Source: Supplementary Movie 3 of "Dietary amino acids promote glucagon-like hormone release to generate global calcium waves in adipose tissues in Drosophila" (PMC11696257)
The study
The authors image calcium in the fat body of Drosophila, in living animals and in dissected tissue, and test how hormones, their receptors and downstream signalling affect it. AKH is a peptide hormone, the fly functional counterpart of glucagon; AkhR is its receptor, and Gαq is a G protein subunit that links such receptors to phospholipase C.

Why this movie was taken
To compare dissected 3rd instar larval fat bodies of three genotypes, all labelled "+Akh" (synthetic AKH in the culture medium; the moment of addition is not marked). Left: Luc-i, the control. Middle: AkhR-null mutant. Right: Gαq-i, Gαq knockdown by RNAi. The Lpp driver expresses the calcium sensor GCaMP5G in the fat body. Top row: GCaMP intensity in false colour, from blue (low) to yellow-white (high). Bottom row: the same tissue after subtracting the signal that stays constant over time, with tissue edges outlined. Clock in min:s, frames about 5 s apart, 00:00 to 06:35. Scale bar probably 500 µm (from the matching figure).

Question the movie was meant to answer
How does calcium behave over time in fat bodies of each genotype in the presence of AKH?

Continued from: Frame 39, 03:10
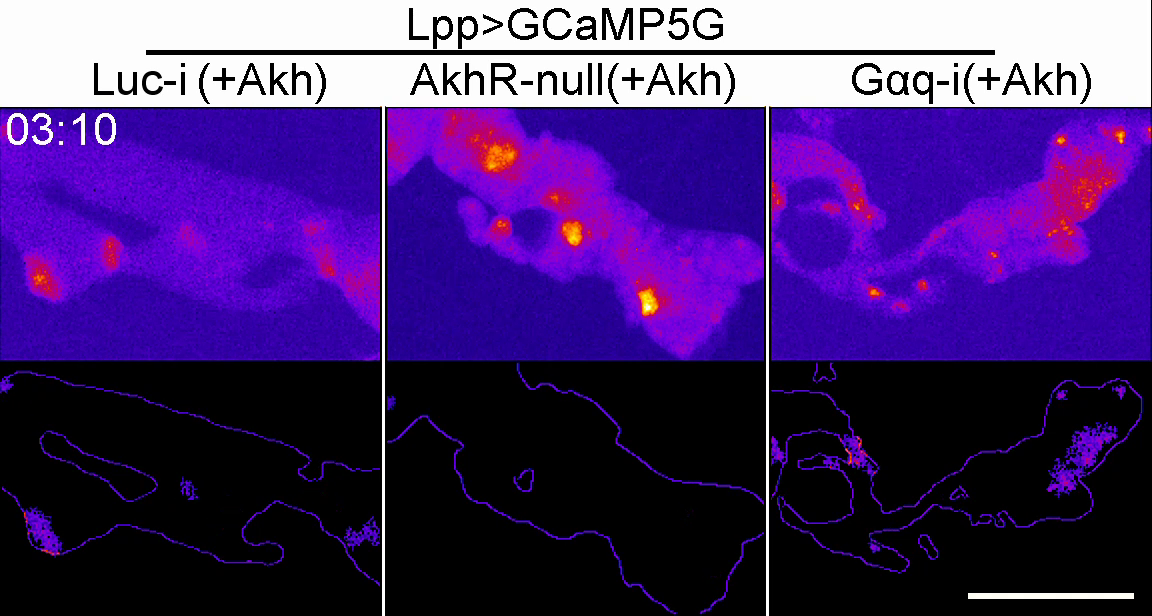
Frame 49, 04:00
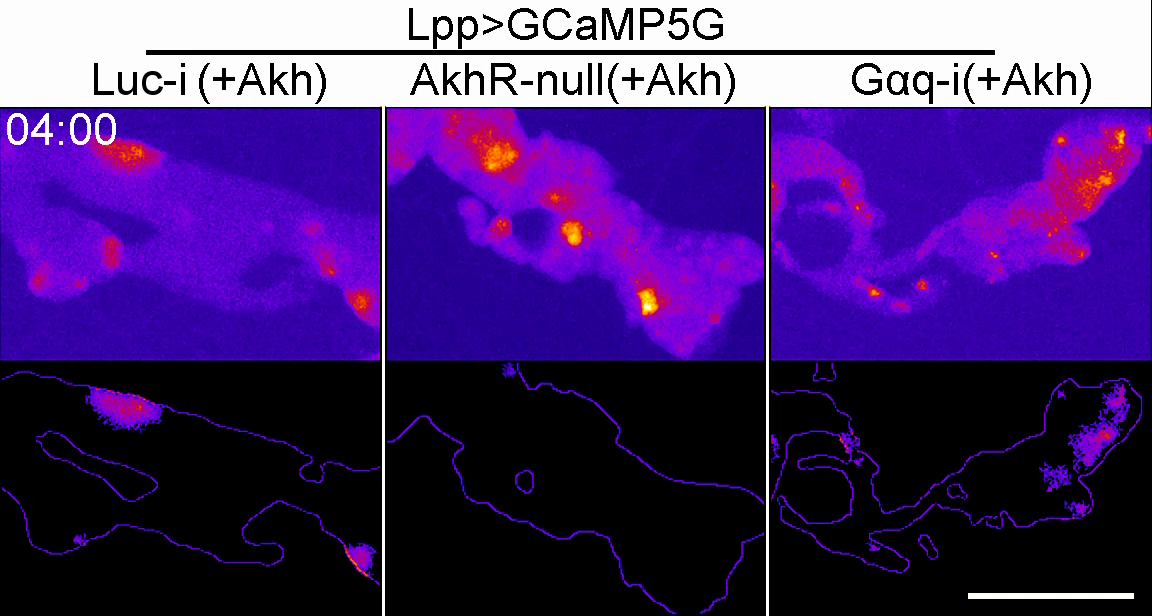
Control fat body starts a further round of calcium activity, while the bulging-margin response travels on and clears. There, activity shifts along the edge, the originally active cells falling as those ahead rise, until only a trace is left at 04:00. The long margin begins a new response from a small patch at 03:45, within about 20 µm (if the bar is 500 µm) of where its first round began at 01:00. The same few cells therefore probably act as an initiating site, as modelled for wing-disc "initiator cells" with high phospholipase C activity (PMC8601605). By 04:00 it reaches about 220 µm along the edge, each front advancing about 5 µm/s. Cells there have probably refilled ER stores and recovered IP3-receptor sensitivity. In tissue beyond the neck, weak activity fades, then the edge cells that fired first of all fire strongly again by 03:45.

AkhR-null cells remain essentially static. In Gαq-knockdown tissue, a separate patch at the tissue end starts around 03:30 and fuses with the main patch by 03:50, while the trailing part detaches, a small side patch appears and the looped end fades. This repeats the control pattern of separate starts joining, but more slowly and less coherently, perhaps reflecting incomplete knockdown.

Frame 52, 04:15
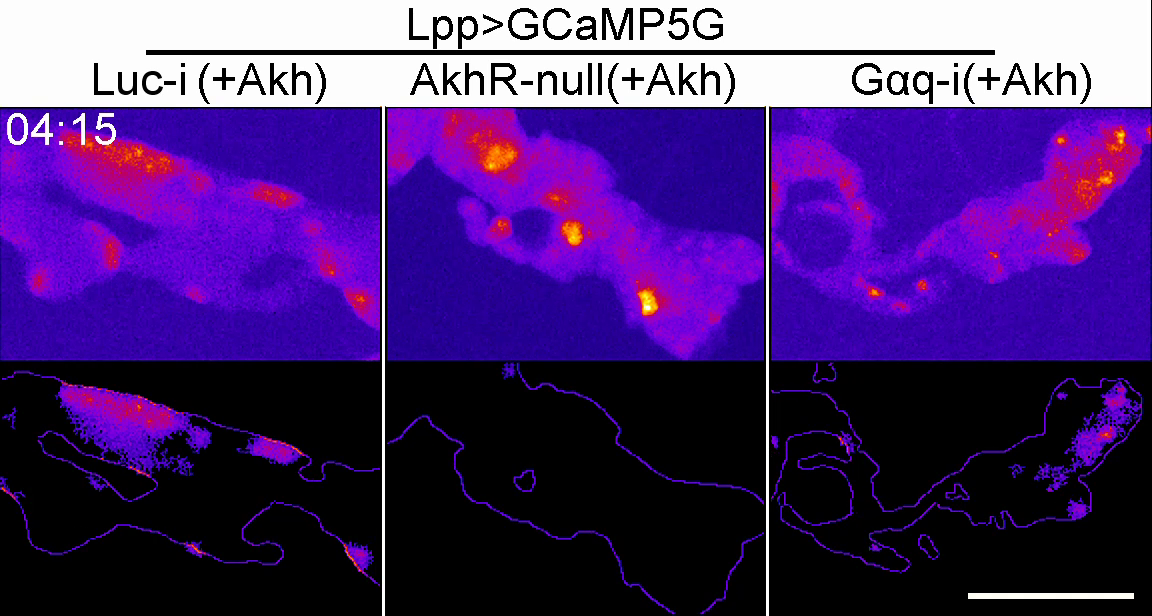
Control fat body is recruiting a second round of calcium activity across its long margin, again from a separate group beside the notch as well as the main patch. The main response now spans about 375 µm of edge (if the bar is 500 µm), its fronts advancing roughly 4–6 µm/s. Inward spread is faster but weaker, reaching the slit by 04:10, so inner cells probably respond with less IP3 or calcium release. The notch group appears by 04:10 and widens to about 150 µm by 04:15, mostly toward the main patch, while a small patch ahead of the main front almost joins it. This resembles the first round, suggesting that some cells are reliably more excitable and that gap junctions help recruit those between, though primed cells could fire independently. Small foci also appear across the slit and on the opposite margin.

AkhR-null cells remain static. Gαq-knockdown activity continues to shift toward the tissue end: the main patch, about 290 µm long, holds its strength, the small side patch brightens and the trailing patch weakens. The response thus drifts slowly along the tissue without becoming a control-like wave.

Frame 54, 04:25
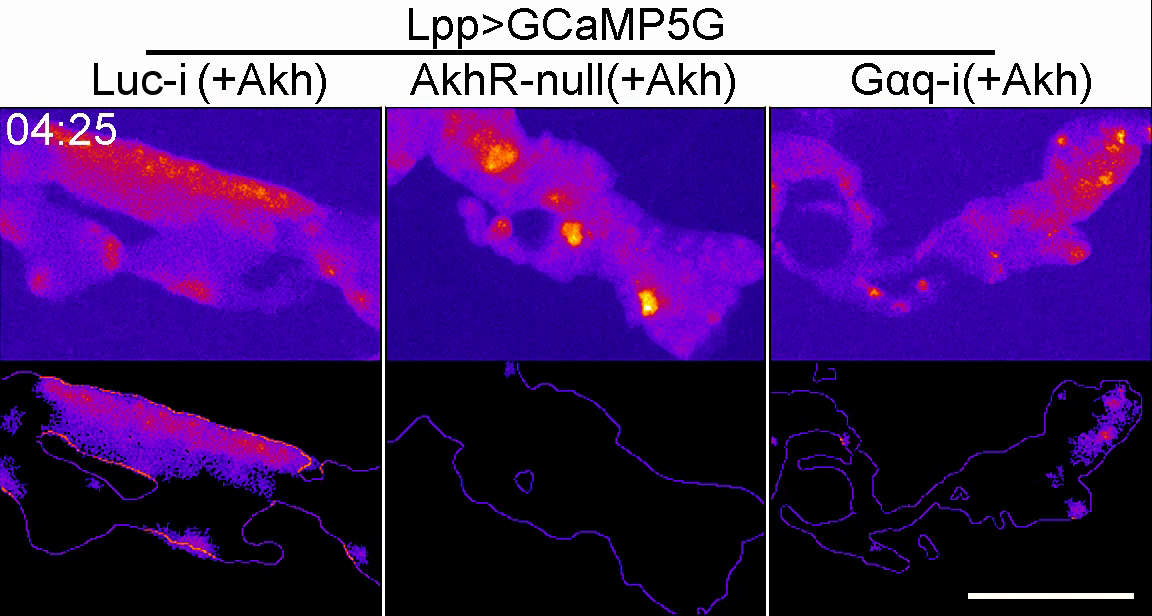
Control fat body has joined its second-round responses into one continuous calcium band along the long margin. The facing fronts narrow the gap to a weak strip by 04:20 and erase it by 04:25, together crossing roughly 200 µm in 10 s (if the bar is 500 µm), helped by the small patch already active between them. The outer front covers about 60–80 µm in the same time, not far below each facing front, so gap cells may receive IP3 or calcium through gap junctions from both sides, or prior AkhR priming may slightly speed their recruitment. Inner cells now respond along most of the slit, still more weakly than edge cells.

The opposite margin also refires: its small focus grows from about 50 to 200 µm, mostly in one direction, toward the bridge, at about 12 µm/s. The one-sided spread suggests unequal coupling or excitability among neighbours. Meanwhile, edge cells beyond the neck are clearing calcium.

AkhR-null cells stay static. Gαq-knockdown activity retracts toward the tissue end, recruiting no new cells.

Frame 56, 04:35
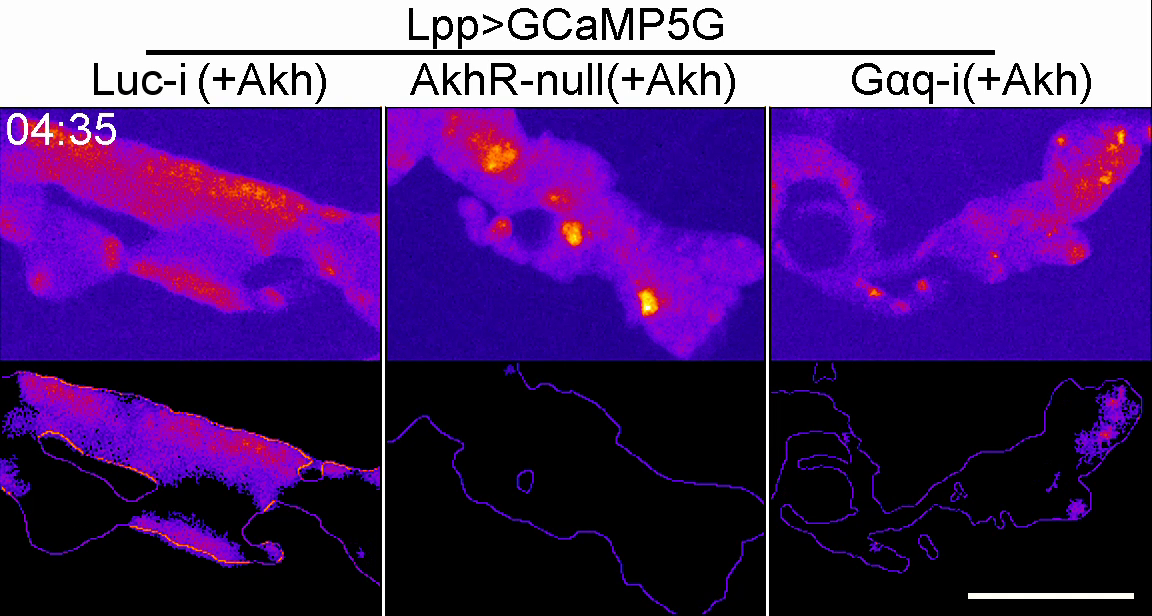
Control fat body is still recruiting cells on both margins while the first cells of the second round begin to recover. Along the lobe margin, the response grows from about 200 to 350 µm (if the bar is 500 µm), but its direction reverses. The bridge-side front stops at the constriction by 04:30, perhaps because few coupled or excitable cells lie beyond it. The other front then accelerates to roughly 15 µm/s toward the tip, where a separate focus has already risen. The tip therefore fires semi-independently, as in the first round, so the one-sided spread I described was temporary.

In the long band, the outer front advances about 70 µm and wraps the slit, while cells in the middle start dimming as pumps probably overtake release. Across the notch, neck edge cells light up within 10 s, consistent with gap-junction relay or local AkhR firing; cells farther beyond have nearly cleared.

AkhR-null cells stay static. Gαq-knockdown activity loses most of its trailing patch, leaving a patch of about 270 µm toward the tissue end and one small side patch.

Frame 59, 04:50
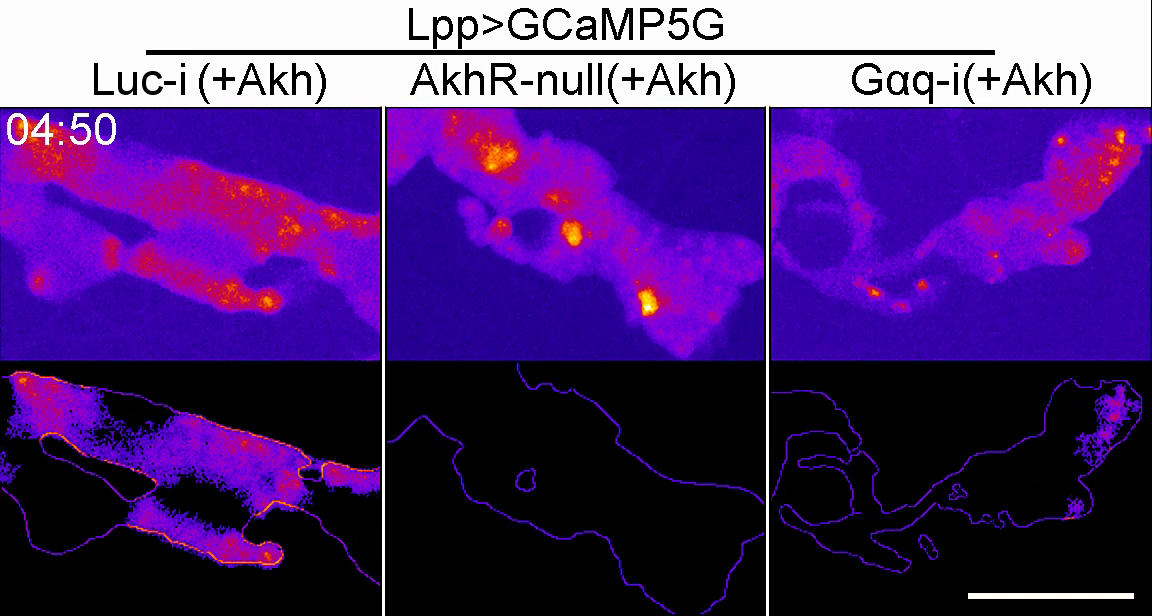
Control fat body completes its second round along the lobe margin while the middle of the long band recovers. By 04:40 the separate tip focus has fused with the main response across a gap of about 70 µm (if the bar is 500 µm), and by 04:50 the tip is the strongest part, as in the first round. Tip cells may hold larger releasable stores or generate more IP3.

In the long band, edge cells in the middle, where this round began, clear first, leaving roughly 200 µm of quiet margin by 04:50, while inner cells beside the slit stay weakly active and still link the halves. They joined later, so they may simply be later in their cycle; weaker release therefore does not always mean earlier recovery. Cells near the notch and inside the neck strengthen meanwhile, consistent with gap-junction recruitment or local AkhR firing.

AkhR-null cells remain static. Gαq-knockdown activity persists in its end cluster without spreading, and its side patch weakens.

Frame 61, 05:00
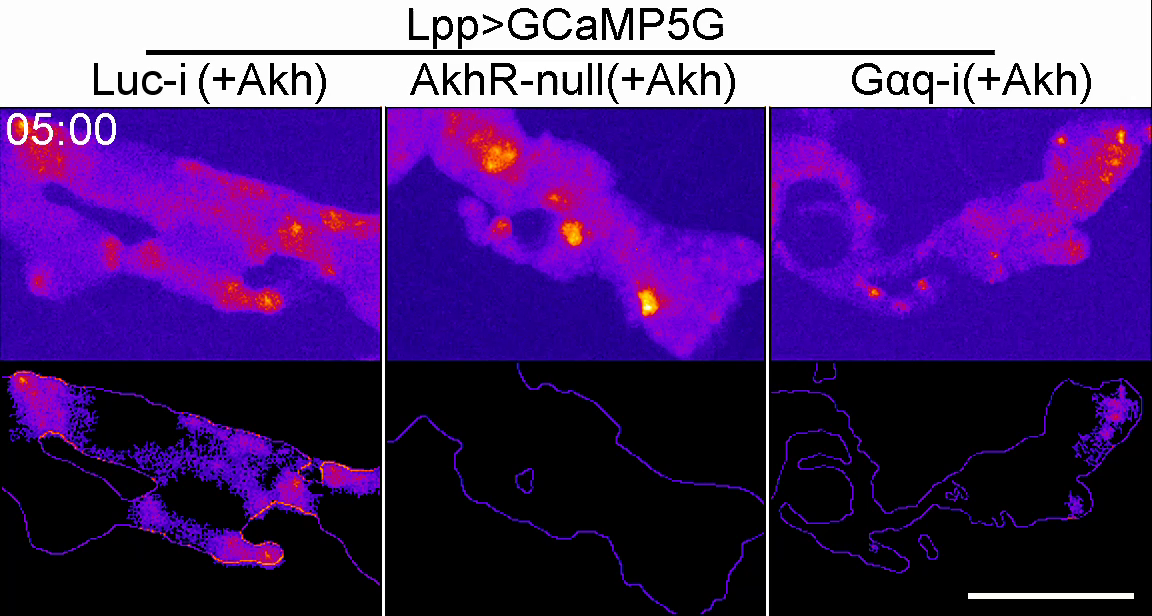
Control fat body is now clearing calcium from much of its second-round response, mainly in place rather than behind a retreating front. Along the lobe margin, the middle cells fade within 10 s while a bridge-side patch and the strong tip persist. The middle lies near where this response began, so those cells probably recover first because they fired first. The first round fits the same rule: it began nearer the bridge, and the bridge side collapsed first.

In the band beside the notch, edge cells dim and break into patches without its outer boundary moving much, and the weak inner strip beside the slit thins, as expected for cells that joined late and are now falling too. Falling IP3 probably lets SERCA and plasma-membrane pumps win across the group. The neck focus becomes compact but stays high, as do the far-end corner and the cells across the notch.

AkhR-null cells remain static. Gαq-knockdown cells keep a weak end cluster and side patch without recruiting neighbours.

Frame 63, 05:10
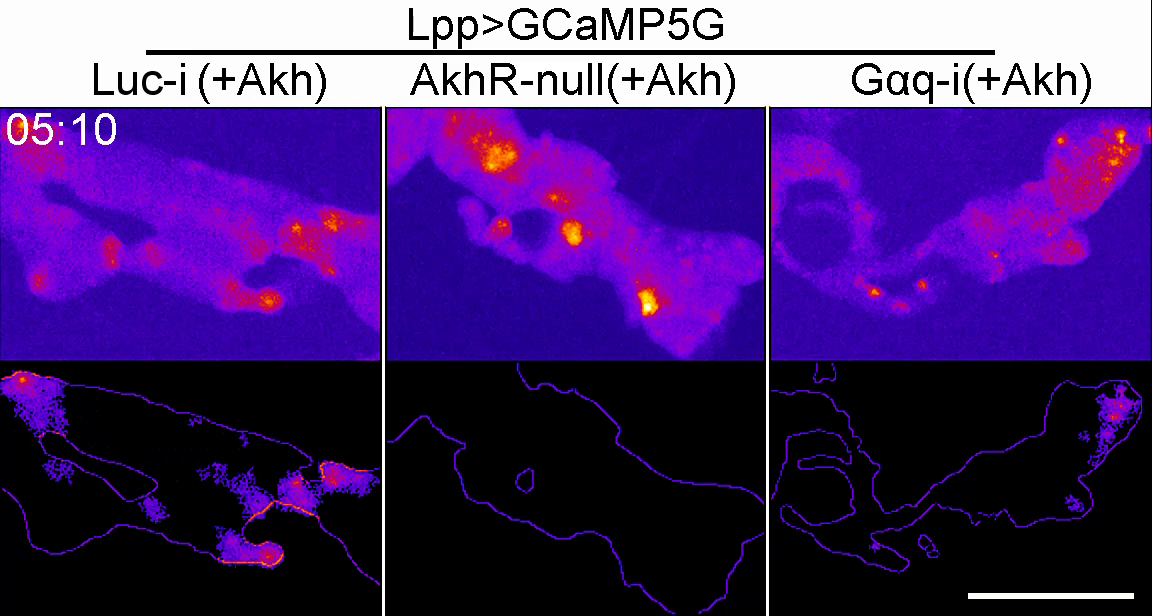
Control fat body is finishing its second round by clearing calcium from the broad, weakly active areas first, leaving a few separate cores. Beside the notch, edge cells fall to traces by 05:10, and the inner strip breaks up until only a patch lining the indentation remains, now detached from the neck. The neck, the cells across the notch and the lobe tip stay high, while the far-end corner narrows toward its edge core. The neck, corner and tip also outlasted their surroundings in the first round. Persistence therefore seems to be partly a property of these cells, perhaps stronger AkhR signalling, larger ER stores or slower clearance.

Across the slit from the corner, a weak patch of about 80 µm (if the bar is 500 µm) appears by 05:05 and persists. Gap-junction relay around the slit's end or independent AkhR-driven firing could explain it.

AkhR-null cells remain static. Gαq-knockdown cells keep their end cluster, while the side patch shrinks without recruiting neighbours.

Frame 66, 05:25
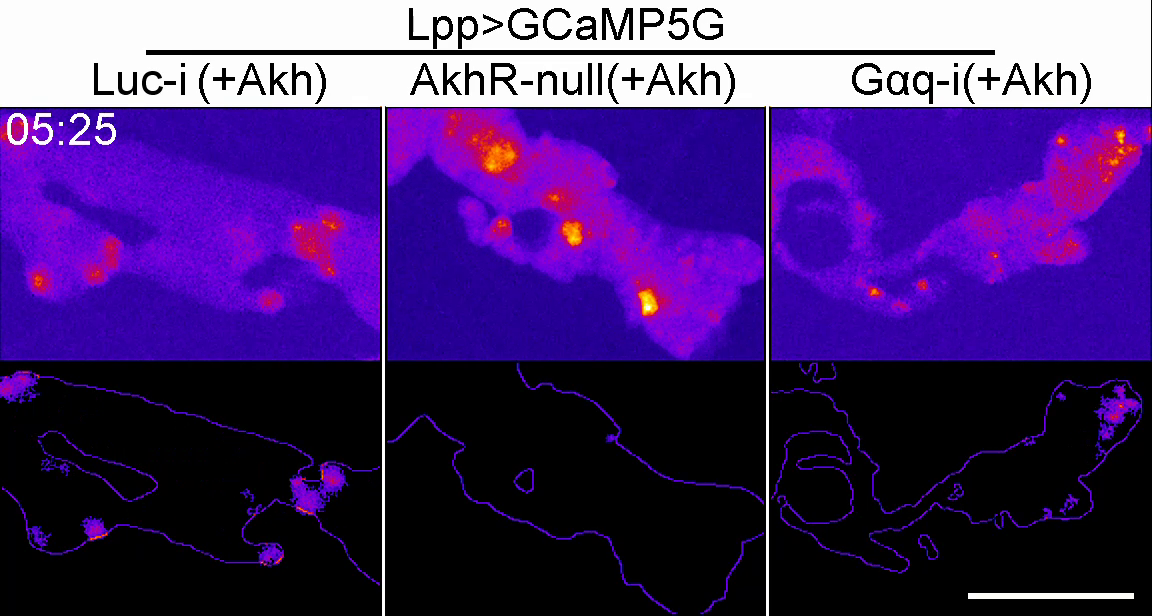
Control fat body is clearing the last of its second round while the bulging margin starts to fire again. A focus rises there near the bridge by 05:15 and strengthens to about 55 µm across by 05:20 (if the bar is 500 µm). The steadily raised cells about 175 µm along the edge follow by 05:20–05:25. Cells between them stay quiet, so these look like separate AkhR-driven initiations, not one relayed wave. This margin last began responding around 02:45, and the long and lobe margins also refired after roughly 2.5–3 min. Similar intervals at different times suggest a local recovery cycle, probably ER refilling and IP3-receptor resensitisation, rather than a tissue-wide clock.

Elsewhere, the lobe shrinks to its tip, and the indentation patch and the patch across the slit fall to traces. The neck, notch and corner cores contract but persist.

AkhR-null tissue shows one small focus rising at its margin from about 05:15, without spread. Gαq-knockdown cells keep a shrinking end cluster, and a new cell-sized focus appears at the side margin by about 05:20, still without recruiting neighbours.

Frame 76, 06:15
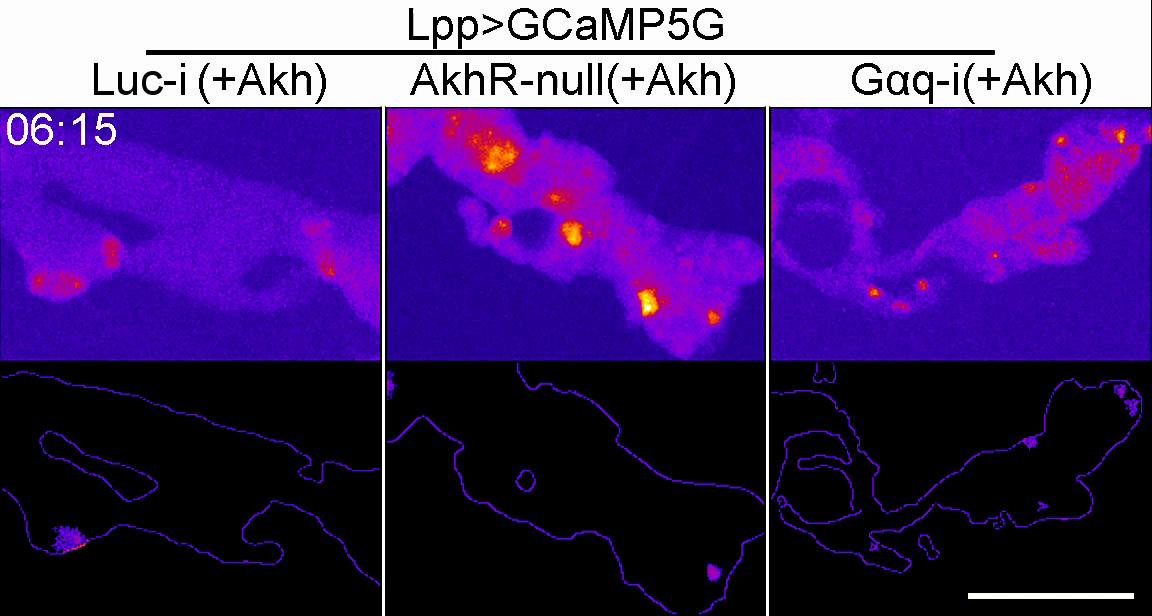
Control fat body is clearing its remaining active cores while the bulging margin completes another local response. There, the steadily raised cells pass activity along the edge toward the separate focus near the bridge, closing a gap of roughly 100 µm by 05:50 (if the bar is 500 µm), more slowly than earlier fusions. Both starting groups then recover, leaving only cells around the meeting point active by 06:15. Gap-junction relay followed by refractoriness would explain why the waves stop after meeting and the last recruits clear last. The lobe tip, neck and far-end corner lose their changing signal in turn by 06:05, without a third round yet.

In AkhR-null tissue, the same end cell that fired around 02:00 rises again from about 05:35–05:40 and stays high without widening. A cell can thus fire repeatedly without the receptor, which makes simple damage less likely, yet it recruits no neighbours; the small margin focus fades. Gαq-knockdown tissue loses most of its end cluster, while the focus on the side margin strengthens and also stays local.

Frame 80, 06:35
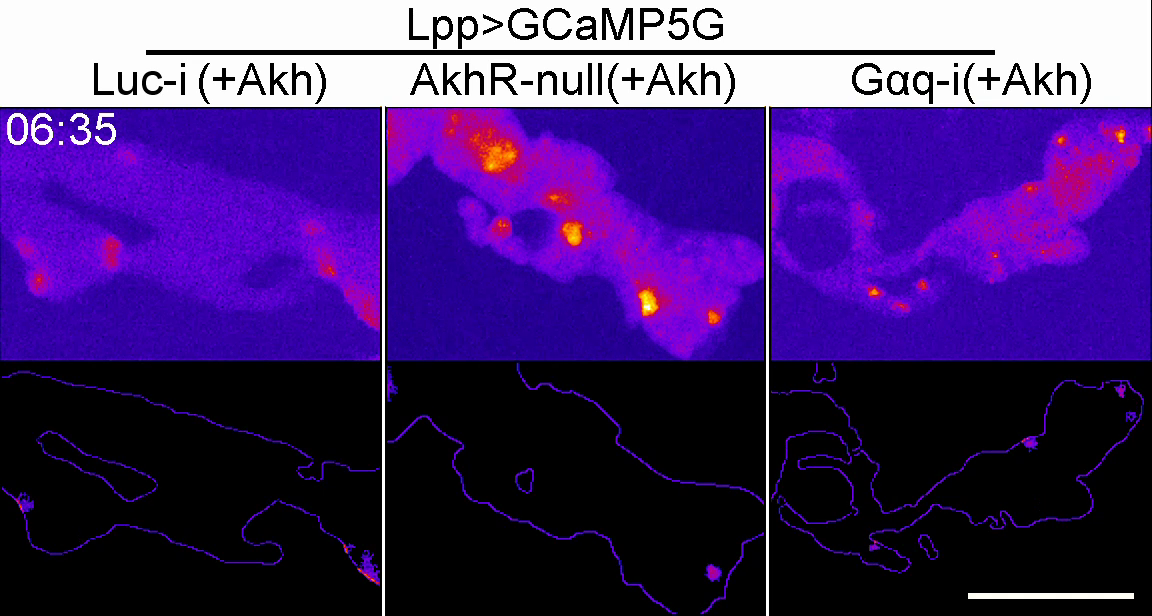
Control fat body finishes one local response and begins others as the movie ends, so it cycles rather than settling. The last cells at the bulging margin's meeting point clear by 06:25, while a small focus rises farther along that margin. Edge cells beyond the neck also rise from 06:25. A separate patch follows roughly 100 µm away by 06:30 (if the bar is 500 µm), and the first widens toward it by 06:35. Similar edge tissue fired around 03:45, so the interval again fits 2.5–3 min of recovery, probably ER refilling and IP3-receptor resensitisation. The staggered patches suggest primed cells, with gap-junction recruitment between them still possible.

The AkhR-null end focus persists without widening, and Gαq-knockdown cells hold only a side-margin focus and dwindling end specks. Over the whole movie, isolated calcium rises survive both losses, but repeated, coherent spread appears only in control, consistent with AKH acting through AkhR and Gαq.

